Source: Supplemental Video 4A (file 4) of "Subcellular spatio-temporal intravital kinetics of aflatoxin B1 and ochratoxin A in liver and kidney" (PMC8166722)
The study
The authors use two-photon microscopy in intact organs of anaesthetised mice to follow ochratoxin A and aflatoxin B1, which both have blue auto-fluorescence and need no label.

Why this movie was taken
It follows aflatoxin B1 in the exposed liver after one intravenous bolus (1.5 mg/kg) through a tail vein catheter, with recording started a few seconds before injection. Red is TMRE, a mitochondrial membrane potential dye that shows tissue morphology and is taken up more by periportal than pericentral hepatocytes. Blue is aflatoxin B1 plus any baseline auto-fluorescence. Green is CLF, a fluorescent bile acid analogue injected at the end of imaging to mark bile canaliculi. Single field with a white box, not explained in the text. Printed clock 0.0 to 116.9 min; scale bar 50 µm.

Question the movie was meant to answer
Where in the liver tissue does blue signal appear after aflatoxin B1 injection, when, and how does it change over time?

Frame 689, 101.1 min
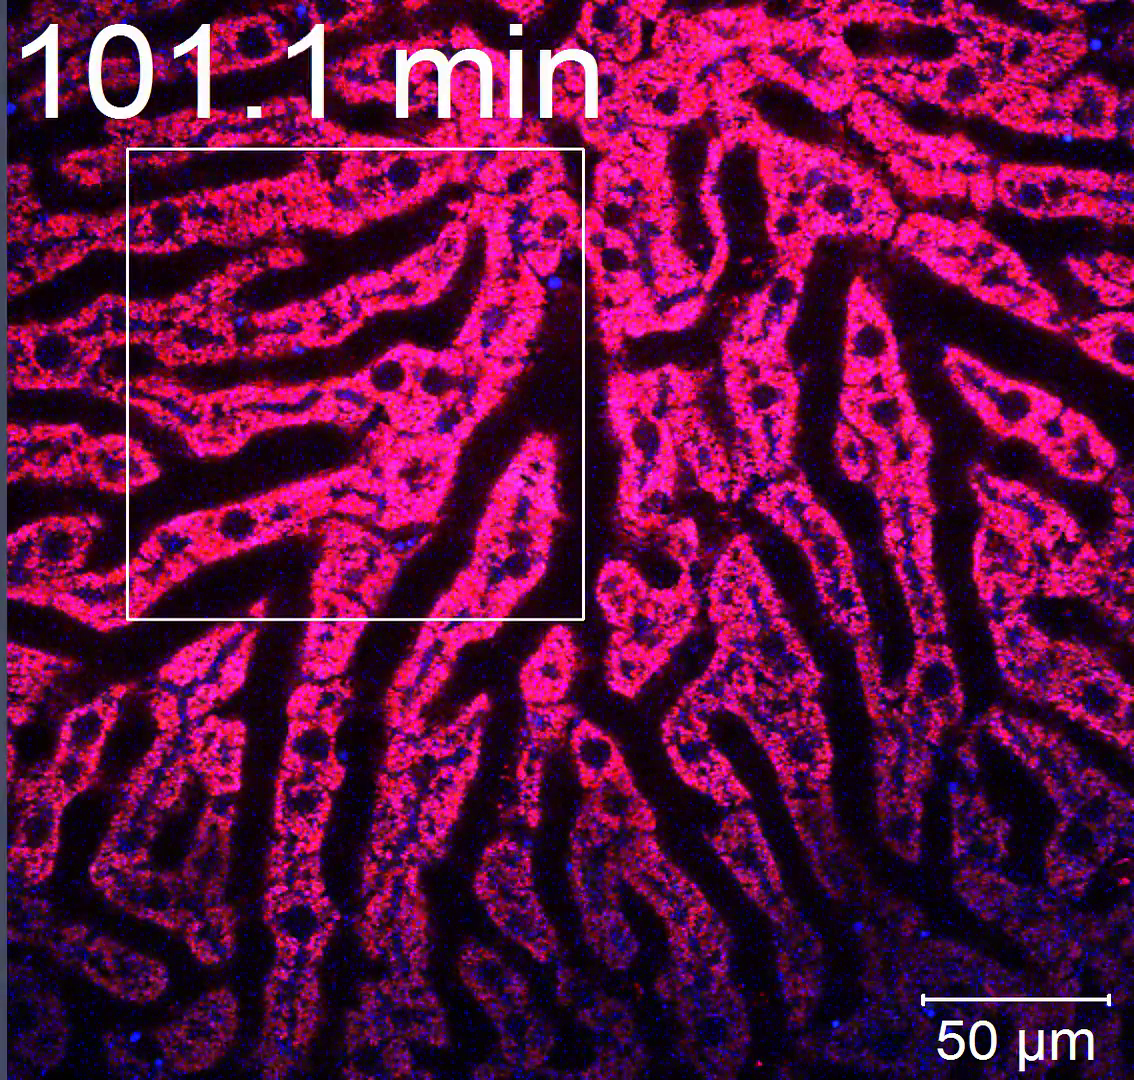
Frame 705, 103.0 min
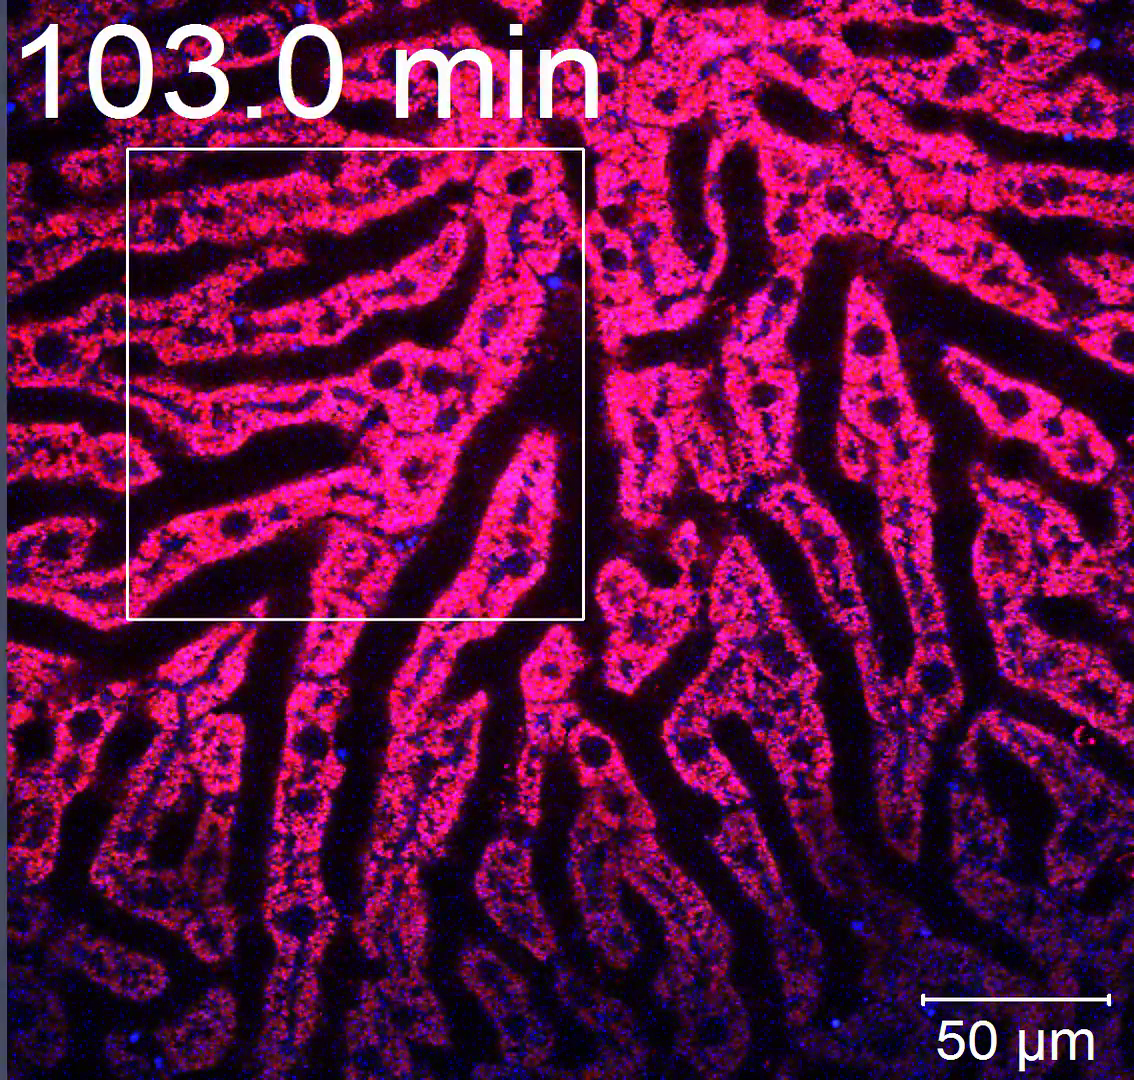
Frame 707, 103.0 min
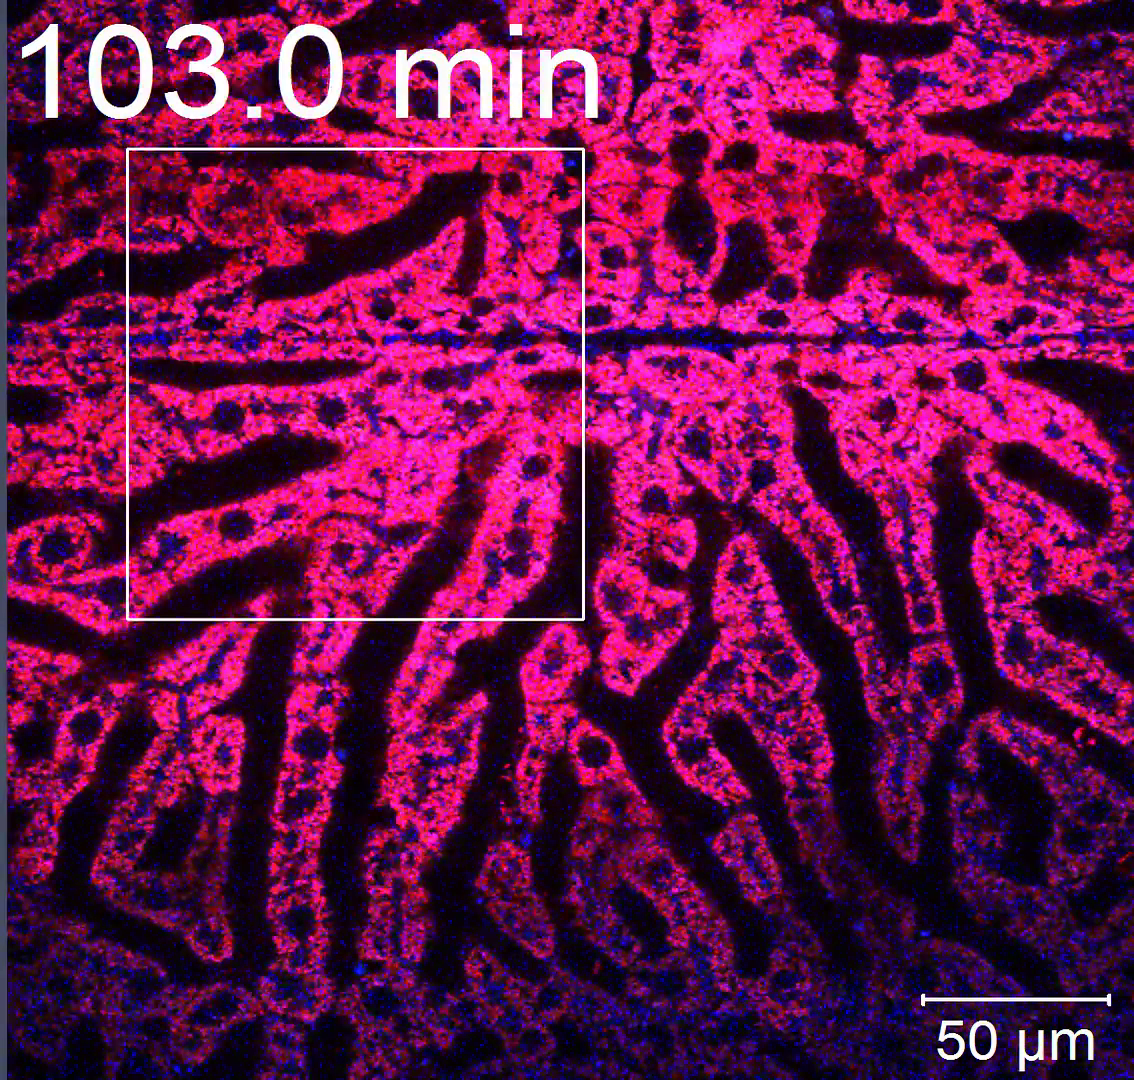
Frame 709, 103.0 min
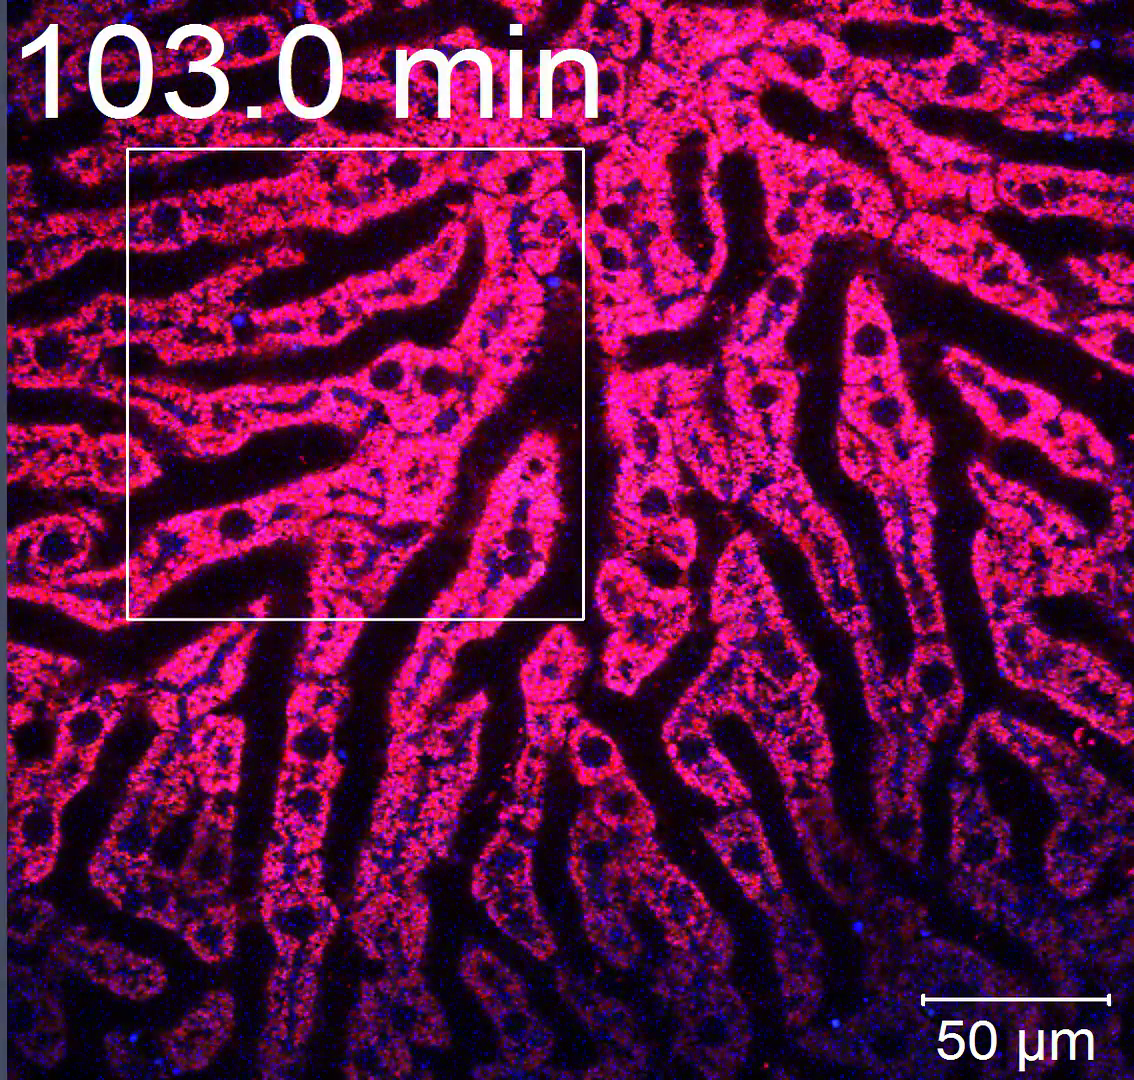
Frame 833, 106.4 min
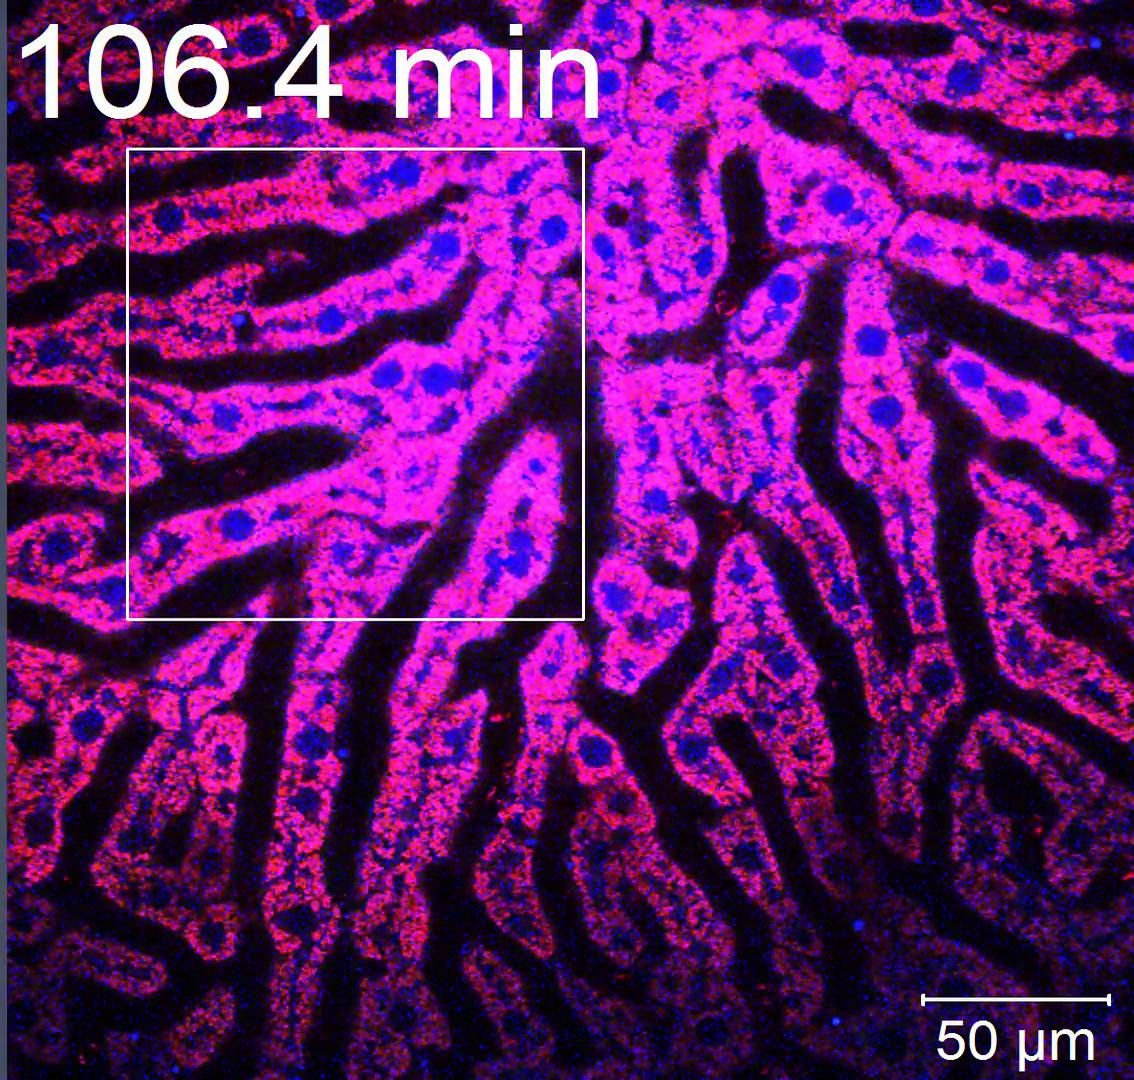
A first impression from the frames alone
A large second wave of toxin-channel signal starts before CLF, with no second dose described. Seen: after more than 20 minutes of near plateau, nuclei and cytoplasm brighten steeply from about 105.4 min, about a minute before CLF reaches the sinusoids, and central nuclei approach their first-wave brightness. Nuclear filling argues against a mitochondrial NAD(P)H rise, and the timing argues against CLF spillover. Inference: toxin left in the catheter was probably pushed ahead of CLF. If so, the animal received a sizeable second exposure and part of the nominal first dose was delayed. A displacement of bound toxin or a vehicle effect is possible but less likely, because the wave enters from the inlet side.

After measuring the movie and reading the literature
Unreported second toxin wave just before bile dye
In one mouse liver, blue toxin-channel signal rises a second time at about 105 minutes, starting near the blood inlet some 40 to 60 seconds before the green bile dye, most likely because toxin left in the injection line was pushed in ahead of the dye.

The tests that would name the cause (injection log, line volume, clean-line CLF, emission spectrum) cannot be run here, and only one animal shows the event. What follows separates what is seen from what is inferred.

Seen: this liver takes up toxin-channel signal twice. After the first bolus, blue fell and lay nearly flat until about 103 min. Recording then returned to one frame per second, as at the first injection, with two motion-torn frames and a refocus that brightened all channels. About 30 s later blue alone climbed, first in periportal cytoplasm and nuclei at frames 775-779. Green bile dye (CLF) was first measurable in periportal sinusoids at frame 819 and rose steeply after about 835.

Of 50 nuclei chosen without using blue, 45 show the blue onset, against 0 of 40 in a control window. In equal regions around them blue precedes green in 46 of 50, with a median lead of 35 s. The stronger statement, that most of the rise precedes CLF, holds near the inlet only. By frame 835 the median nucleus has made 84% of its rise in the TMRE-rich third, 40% in the middle third and 10% in the low-TMRE third. Overall 15 of 50 had reached half by then, and by nuclear blue alone 13 of 45 started after green reached their surroundings. Nuclear red also crossed its threshold in 29 of 50, unexplained.

The wave resembles aflatoxin B1 arriving in blood: same entry pattern (rho 0.62), nuclear filling, then decay. Ochratoxin in liver instead stays mostly outside nuclei. CLF spillover could supply at most about a sixth of the low-zone rise and little near the inlet.

Inferred: the second wave is slower and reaches the low-TMRE side about 52 s late, against 4 s the first time. This suits a slower input extracted first near the inlet and followed by CLF. The paper gives both compounds through the tail-vein catheter and no flush was found. Residual toxin pushed ahead of CLF is the best explanation, about 60%. A deliberate unstated second dose is the main rival, about 22%, as the kidney experiment used two declared doses; pixels cannot tell them apart.

Fig. 4 ends near 100 min, so its curves are not contaminated and the wave is not reported. Line retention is well known clinically. This is a caution about dose and the last ten minutes of one video, not new liver biology.

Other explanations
1) A deliberate, unstated second AFB1 dose just before CLF: about 22%. For: wave size; the paper gives two AFB1 doses in kidney (Fig. 6) and two OTA doses. Against: for liver the Methods state only CLF at the end; slower than dose 1. Pixels cannot separate this from residue.
2) Displacement or redistribution of bound AFB1 or metabolites, or another physiological effect of the CLF injection: about 10%. For: in low-TMRE nuclei the rise coincides with CLF. Against: near the inlet 84% of the rise (median of 17 high-TMRE nuclei) is complete by frame 835, although CLF below detection could arrive earlier.
3) NAD(P)H or other auto-fluorescence: about 3%. Against: nuclei fill, and periportal cytoplasmic TMRE is 201-207 over frames 773-829. The unexplained nuclear-red change in 29 of 50 is noted.
4) CLF spill into blue: about 3% as the cause. Near the inlet nuclear green is nearly flat (4.7 to 6.8). In the low zone nuclear green rises about 31 units; as periportal sinusoid green fell 15 to 5, blue fell 37 to 28, so spill is at most about 0.9 and could supply up to about 28 of the 162 units there (inference). Canaliculi late may contain spill (blue 195 to 230, green 36 to 208).
5) Focus, gain or splice: about 2%. The refocus affects all channels and precedes the wave by 30 s; control nuclei give 0 of 40 onsets.

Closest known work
Nearest: PMC8210093 (opened): unflushed human infusion lines retain 2-33% of antimicrobial doses. Same principle; it calculates loss in clinical sets and does not image a later washout. What is left as new is only the instance: a probable late washout visible in this movie.
PMC8166722 (opened): the source; same movie and first wave, second wave neither described nor plotted.
PMC9525345 (opened, targeted passages): same group, OTA by the same brand of catheter; nothing on flush, CLF or a second dose found.
PMC5316407 (opened, targeted passages): same group's method, catheter and CLF; no flush or dead-volume statement found.
PMC4446496, PMC12364367 (search abstracts only): flushing reviews.

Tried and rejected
CLF spillover, TMRE change, focus shift and splicing as the cause of the early inlet rise. The first nuclear masks used blue in their selection, so counting was redone on red-only nuclei with a no-injection control; this narrowed the claim that most of the rise precedes CLF to the inlet side. The 74% tile fraction used unequal thresholds and was replaced by equal regions. Wave-1 masks drift after about 5 min, so decay rates were not compared. Dose was not estimated because of clipping.

